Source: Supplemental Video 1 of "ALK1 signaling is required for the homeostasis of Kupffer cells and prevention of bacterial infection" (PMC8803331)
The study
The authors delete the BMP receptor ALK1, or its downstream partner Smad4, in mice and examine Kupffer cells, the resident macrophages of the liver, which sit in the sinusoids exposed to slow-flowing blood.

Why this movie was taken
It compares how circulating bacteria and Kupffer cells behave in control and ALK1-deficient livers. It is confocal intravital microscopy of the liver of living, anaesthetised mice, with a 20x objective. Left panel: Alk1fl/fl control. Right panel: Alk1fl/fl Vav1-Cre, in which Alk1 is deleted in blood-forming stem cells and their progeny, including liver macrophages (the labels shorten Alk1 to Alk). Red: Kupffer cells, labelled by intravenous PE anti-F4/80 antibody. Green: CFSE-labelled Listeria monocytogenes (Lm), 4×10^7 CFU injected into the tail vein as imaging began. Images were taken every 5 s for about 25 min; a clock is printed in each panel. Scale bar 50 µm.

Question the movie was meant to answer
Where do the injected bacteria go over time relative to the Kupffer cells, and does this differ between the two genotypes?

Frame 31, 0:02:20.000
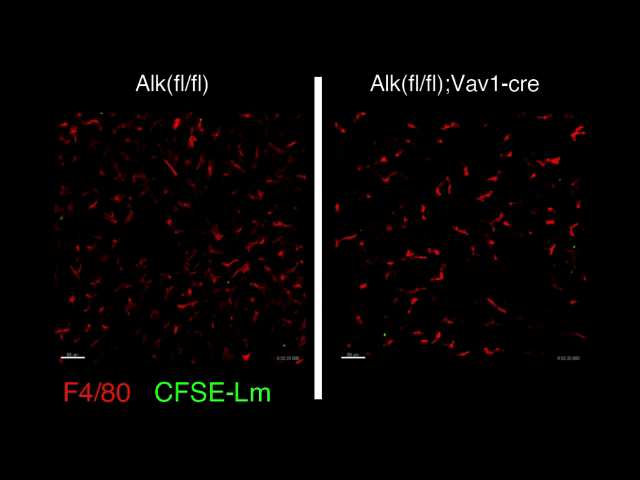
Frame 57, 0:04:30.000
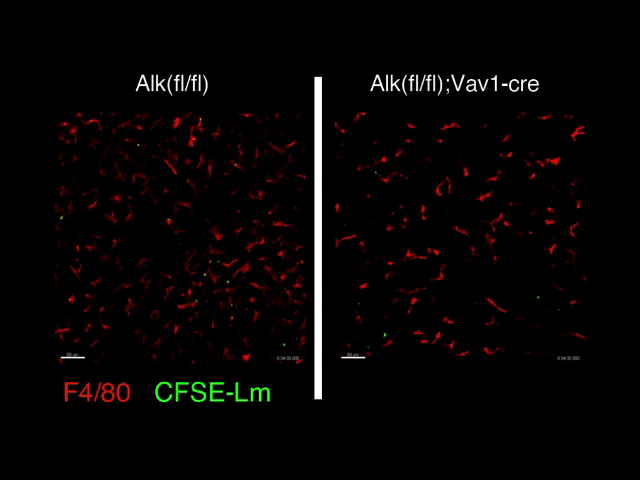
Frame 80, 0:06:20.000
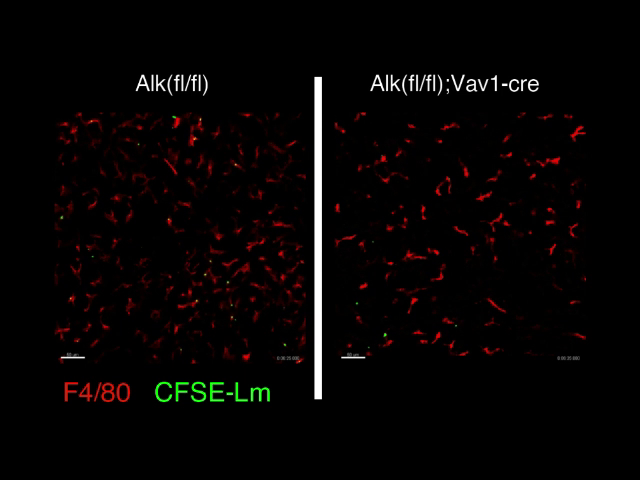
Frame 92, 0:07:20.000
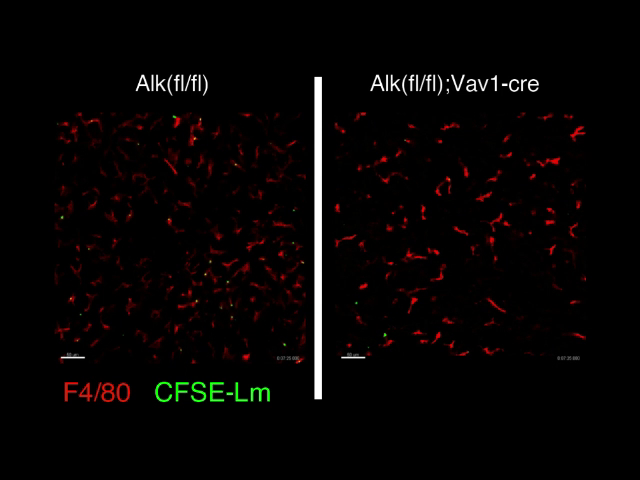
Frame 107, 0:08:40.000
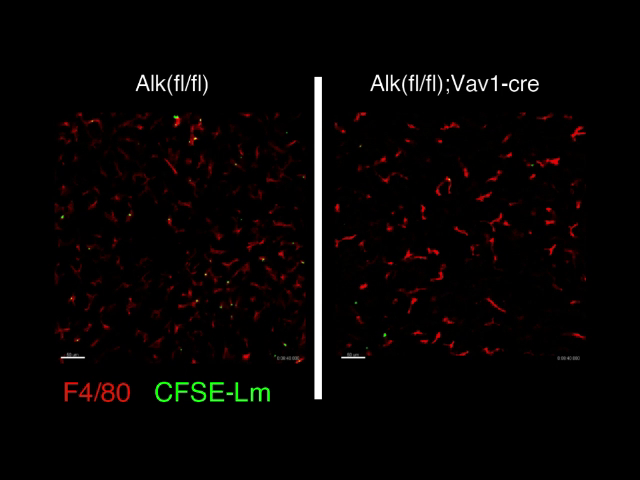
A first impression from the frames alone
F4/80-independent arrest is of similar size in both livers; the deficit lies almost entirely in the macrophage part. At the end the notes count about 25 firmly held bacteria in the control, some 18 on F4/80, and about 15 in the ALK1-deficient liver, with at least five cells holding them. That leaves about seven off F4/80 in the control and up to about ten without ALK1. Several of these are very durable: a bright one in the ALK1-deficient liver stays from about 1:05 to the end, and the control also has spots with no clear F4/80, at a field edge and among the dense cells, that last most of the movie. Inference: off-macrophage arrest may be an ordinary second sink, not a consequence of ALK1 loss, modestly raised by longer exposure to circulating bacteria. Endothelium, platelets, neutrophils or F4/80-low macrophages could be the holder.

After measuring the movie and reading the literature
Lost bacterial capture lies mainly on liver macrophages
In three of three movie pairs, livers lacking ALK1 or Smad4 hold far fewer bacteria on stained macrophages; a few bacteria are held away from the stain in every liver, but in controls most of those measured lie on or near faint stain, so an equal second sink is not shown.

What the claim needs and the movies cannot give comes first: no label for endothelium, platelets or neutrophils, one optical plane, one field per genotype per movie. So the holder of bacteria that stop away from F4/80 is unknown, and equality between genotypes cannot be tested across mice.

Blood-borne Listeria normally stop on Kupffer cells. The first reader argued that ALK1 loss removes mainly that part and leaves an equal off-macrophage part. I tracked every green spot. At the end the control holds 23 and the ALK1-deficient liver 13, near the reader's counts. A lone green bacterium shows false red in this merge, so I calibrated on 687 fleeting bacteria.

The first half of the claim holds in three of three pairs. Bacteria held at least a minute on F4/80 fall from 39 to 8 with Vav1-Cre, 31 to 8 with Clec4f-Cre and 68 to 12 with Smad4 loss. The paper plots this deficit itself.

The second half does not hold cleanly. Off F4/80, the counts go 6 to 11, 8 to 11, and 9 to 3. The pooled 23 versus 25 hides opposite directions, and with the loosest cut and long holds it falls 31 to 16. Requiring no F4/80 nearby gives 7 versus 13, 3 versus 8 and 5 versus 5. Per detected passing bacterium, mutant over control is 1.02, 0.85 and 0.24, so there is no constant rate.

The sites also differ in kind. In the main and Smad4 movies, only 3 of 17 control off tracks landed where red was no higher than in ordinary gaps, against 12 of 16 in the mutants. The two longest control ones sit on faint red. Many control sites are therefore probably dim or out-of-focus macrophages. In the main ALK1-deficient liver all 12 were 14-60 µm from F4/80, and three stayed within 2.1 µm for 10 to 24 minutes. Only 6 of 12 moved less than 3 µm overall, so not all are firmly held.

My reading, inferred: the defect is on the macrophages, and a weak arrest elsewhere probably exists in the mutant livers. Its presence at equal size in controls is not shown. Longer exposure may explain the excess with ALK1 loss, but the Smad4 mutant, also with prolonged passing, does not show it.

The paper does not count off-F4/80 bacteria in what I read. A Klebsiella study already describes bacteria on the sinusoid wall without apparent Kupffer cells and gives wall binding or focus as reasons. New here is only the split by genotype. A genetic macrophage reporter, endothelial label and full stacks in several mice would decide it.

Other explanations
(1) Out-of-plane or weakly stained macrophages: main cause in controls about 0.6, in mutants about 0.35. For: 14 of 17 control off tracks have pre-arrival red above the 75th percentile of gaps. Against in mutants: 12 of 16 do not; but out-of-plane cells would be invisible too.
(2) ALK1/Smad4 loss raises off-macrophage arrest, directly or by exposure: about 0.2. For: strict 7 vs 13 and 3 vs 8; clean sites 3 of 17 vs 12 of 16. Against: Smad4 strict 5 vs 5, middle cut 9 vs 3; per-pass 1.02, 0.85, 0.24.
(3) Equal ALK1-independent second sink in both livers (the reader's view): about 0.2. For: pooled 23 vs 25. Against: clean-site counts and opposite directions between pairs.
(4) Moving unlabelled leukocytes carry some: a minor part; a few tracks creep 16-41 µm.
(5) Display artefact: not the whole cause. Red leakage biases toward ON; bright bacteria on dim macrophages bias toward OFF, chiefly in controls.

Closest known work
PMC9342791 (opened) is nearest: liver intravital imaging of Klebsiella reports bacteria immobilised on Kupffer cells 'and occasionally vascular wall', deposited without apparent KC association, and names out-of-focus KCs or sporadic wall binding as causes; KC ablation removed nearly all capture. Left as new: only the Listeria, ALK1/Smad4 split of on- versus off-F4/80 holding. PMC6783440 (opened): Cryptococcus, KC depletion sharply lowers arrest and raises release; different organism. PMC9368782 (opened): KC niche loss impairs bacterial clearance; no off-KC count in passages read. PMC13722319 (opened): review; cites Wang 2023 (not opened) on macrophages and sinusoidal endothelium in vaccine-elicited capture. PMC3182912 (abstract only): endothelium clears most adenovirus. PMC4972575 and PMC11458870 were not available.

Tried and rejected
Plain red threshold at the bacterium: green spots leak into red. Pre-arrival red alone as the classifier: cells shift (correlation falls to 0.70-0.78). First threshold in movie 2 control: texture and edge artefacts (2466 tracks), redone, where a few faint textured spots may still count as off in the control. Raw tracks: one bacterium can break in two, so sites were merged; a check uses unmerged tracks. Claims dropped on re-check: 'off F4/80 does not fall' as a general rule (it falls in the Smad4 pair), and a fixed off-F4/80 rate per pass.

